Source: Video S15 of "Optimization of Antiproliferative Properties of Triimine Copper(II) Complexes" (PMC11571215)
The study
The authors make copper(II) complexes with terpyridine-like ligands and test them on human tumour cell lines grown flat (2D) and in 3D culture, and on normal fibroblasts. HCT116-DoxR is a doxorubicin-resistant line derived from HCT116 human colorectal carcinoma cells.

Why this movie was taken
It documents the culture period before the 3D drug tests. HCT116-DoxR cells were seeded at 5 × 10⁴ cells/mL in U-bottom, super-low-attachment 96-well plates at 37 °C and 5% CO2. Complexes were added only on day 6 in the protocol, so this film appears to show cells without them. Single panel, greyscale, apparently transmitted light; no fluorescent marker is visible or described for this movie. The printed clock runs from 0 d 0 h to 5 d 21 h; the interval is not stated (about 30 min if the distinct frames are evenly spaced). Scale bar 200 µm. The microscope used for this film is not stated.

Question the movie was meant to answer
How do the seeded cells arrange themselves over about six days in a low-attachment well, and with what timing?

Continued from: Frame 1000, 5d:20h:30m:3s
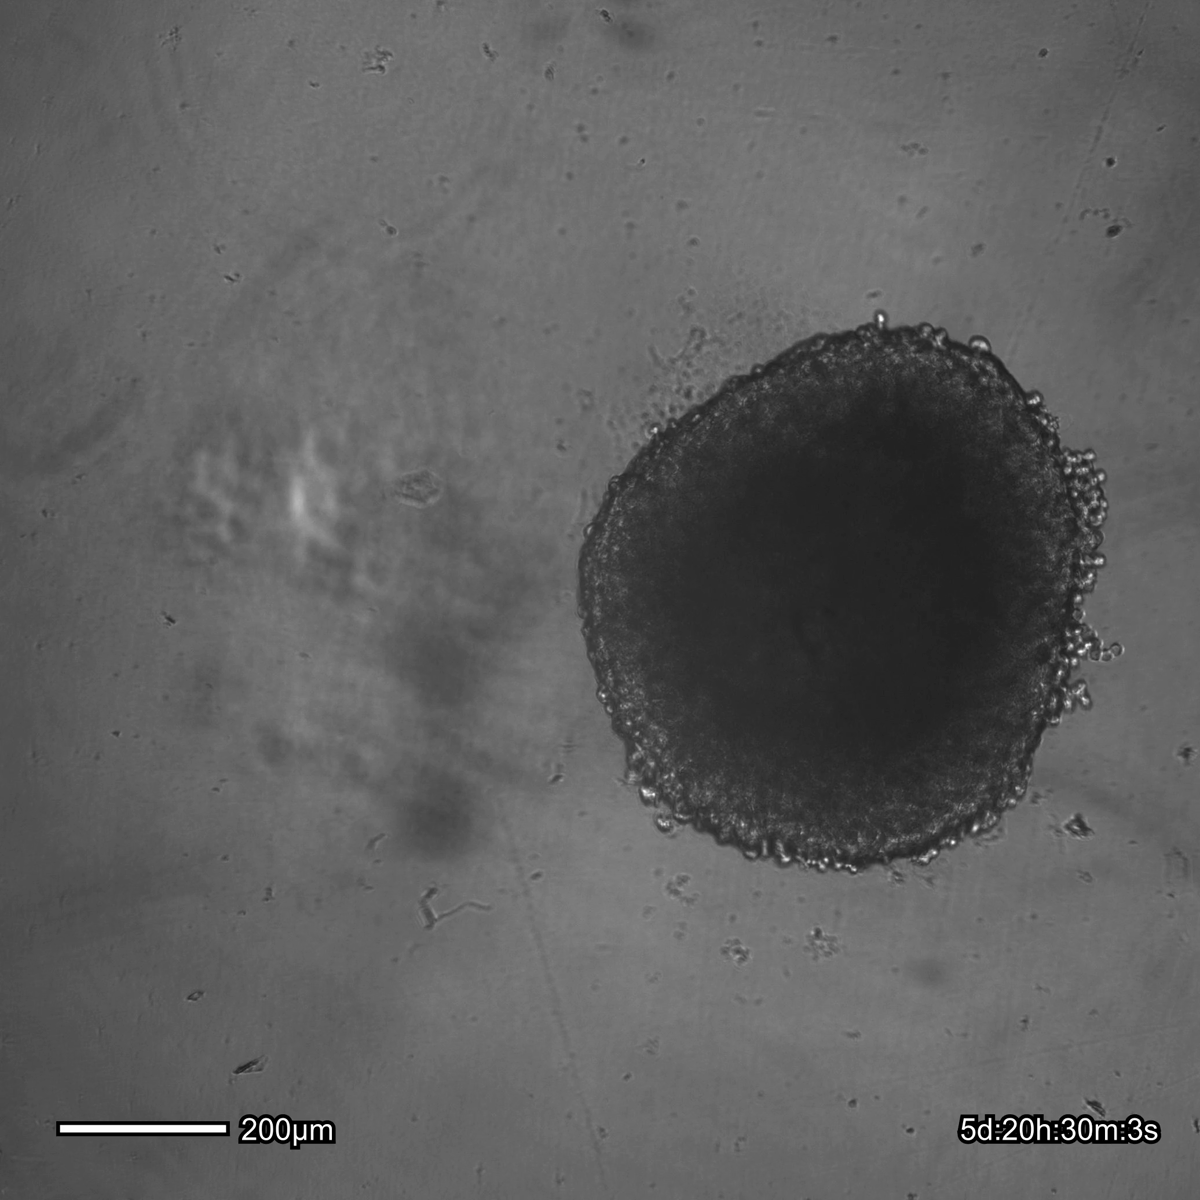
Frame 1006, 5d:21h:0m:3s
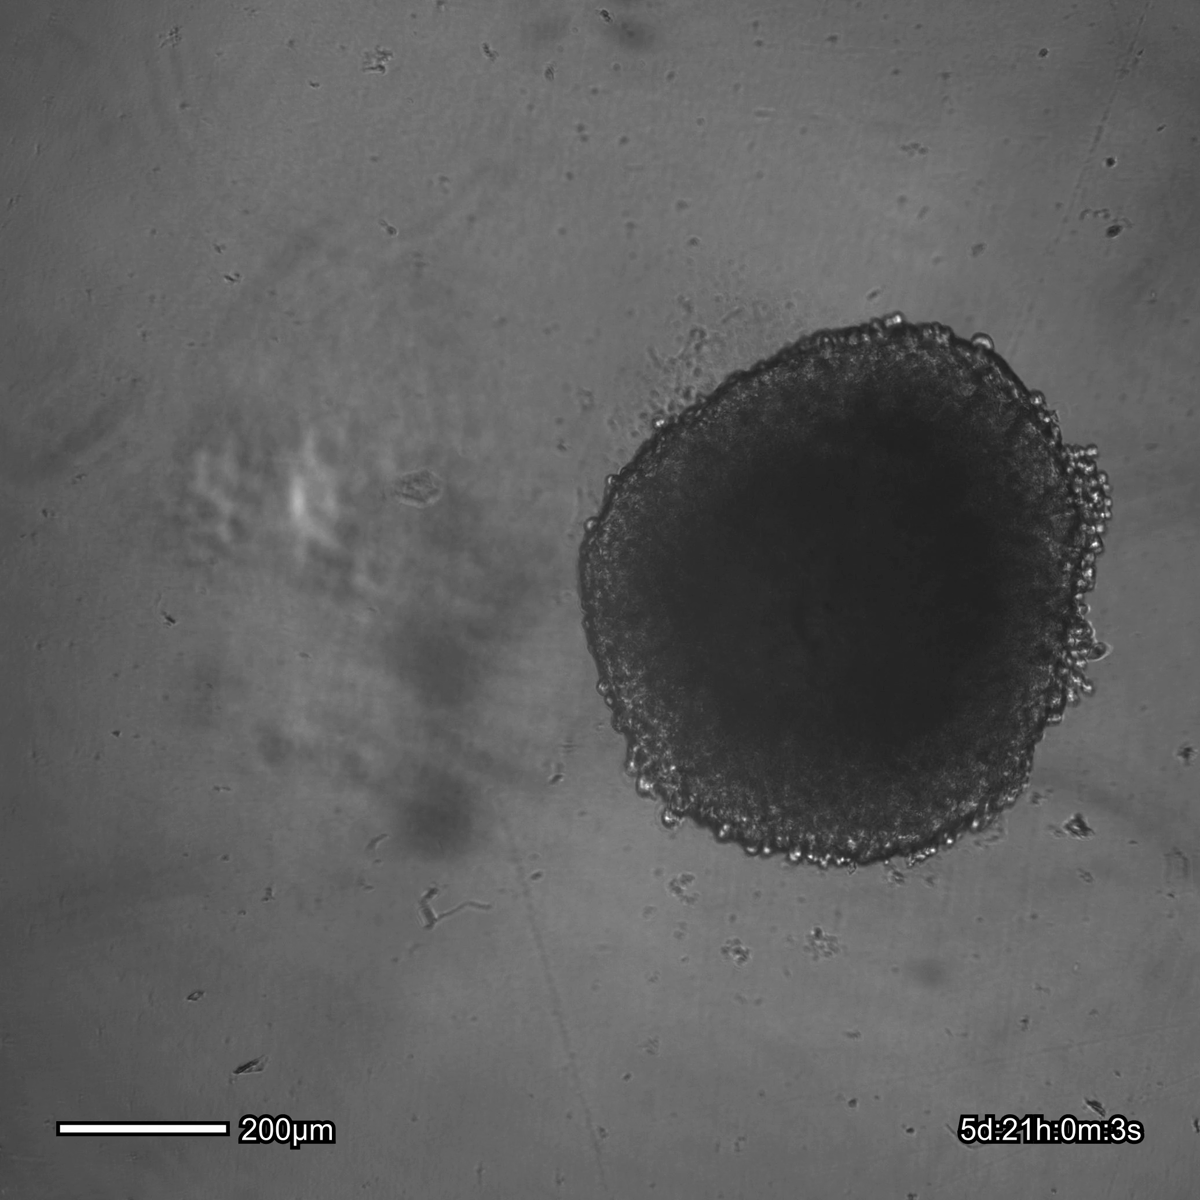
The HCT116-DoxR spheroid keeps its overall form while the loosely held cells on its right flank rearrange. In this half hour its body stays about 0.64 mm across and turns by no more than a degree or two. The short chain of round cells that stuck out from the lower clump no longer extends freely and lies folded against the flank, and the clumps form a more continuous fringe. A bright cell standing out at the top now sits lower against the rim.

Flexible contacts probably let these cells be drawn in by new adhesion, although fluid motion could fold them passively. Retention slightly favours attached cells over material being shed, but proves neither viability nor division.

The film thus shows gathering complete within about 1 h, holes sealed by about a day, shrinkage ending around day 2.5, and then slow growth that widens the footprint by nearly a fifth between 3 d 5 h and the end. Without visible drug exposure, these cells form one cohesive, slowly growing spheroid, but not a smoothly sealed one.

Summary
HCT116-DoxR cells that cannot grip the well build a tissue by holding and pulling on one another. Rounded cells were swept into a nearly single-layered sheet within 30 min and an even disc about 1.25 mm across by 1 h, too fast for crawling, so gravity or fluid flow probably gathered them. The disc shrank from the start, and from about 4 h it also tore into cords and clumps around holes. It narrowed to 1.08 mm at 9 h, 0.84 mm at 17 h and 0.71 mm at 24.5 h; the last clear hole closed at about 23 h. Cadherin adhesion and actomyosin tension probably drove this, though neither is labelled. Part of the upper rim folded onto the sheet at 20 to 22 h, and through days 1 to 2 the lobes merged and the mass darkened, probably by stacking into more layers. Shrinkage ended around day 2.5. The footprint then grew, by nearly a fifth from 3 d 5 h to the end, while the spheroid repeatedly rocked as one body. The surface never sealed smoothly.

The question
The movie answers how and when the cells arrange themselves clearly in projection, but only for one well. The cells gather by about 1 h (scattered at 0 h, crowded at 0 d 0 h 30 min), form a perforated network by 9 h that is still open at 17 h, and make a continuous mass by about 23 h. Lobes merge and corners blunt as shrinkage slows and stops at about 2 d 12 h, and from day 3 the spheroid widens slowly, from about 0.59 mm to 0.64 mm at 5 d 21 h. Contraction therefore gives way to growth well before the drug tests on day 6. The movie only partly answers its internal arrangement, because height, layering, division and viability cannot be read through the opaque core.

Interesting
1. Holes open from about 4 to 9 h while the whole sheet is already shrinking, resembling dewetting of a cohesive film. Local clustering may outrun the inward pull and break weak early contacts. I am confident of the pattern and less sure of the cause. Test: blebbistatin or a P-cadherin-blocking antibody, with live actin imaging. P-cadherin is the better target because parental HCT116 spheroids tolerate E-cadherin knockdown but need P-cadherin (PMC5773514).

2. The footprint reverses from shrinking to growing at about day 2.5 to 3, then rises about 6% per day, far less than free doubling would give. Division may be largely offset by compaction, thickening or loss, or may be slow. I am confident of the growth in projection and unsure of the balance. Test: side-on light-sheet volume, EdU, cleaved caspase-3 and cell counts, with parental HCT116 alongside.

3. By 5 d 20 h 30 min, round cells fringe the right flank while the upper-left rim is smooth. This could be outward proliferation, a poorly adhesive subpopulation such as the P-cadherin-negative cells of parental HCT116, or shed cells lodging after rocking. I am confident of the asymmetry, with low confidence in its meaning. Test: a nuclear reporter with a death dye, P- and E-cadherin staining, and replicate wells kept still or gently rocked.

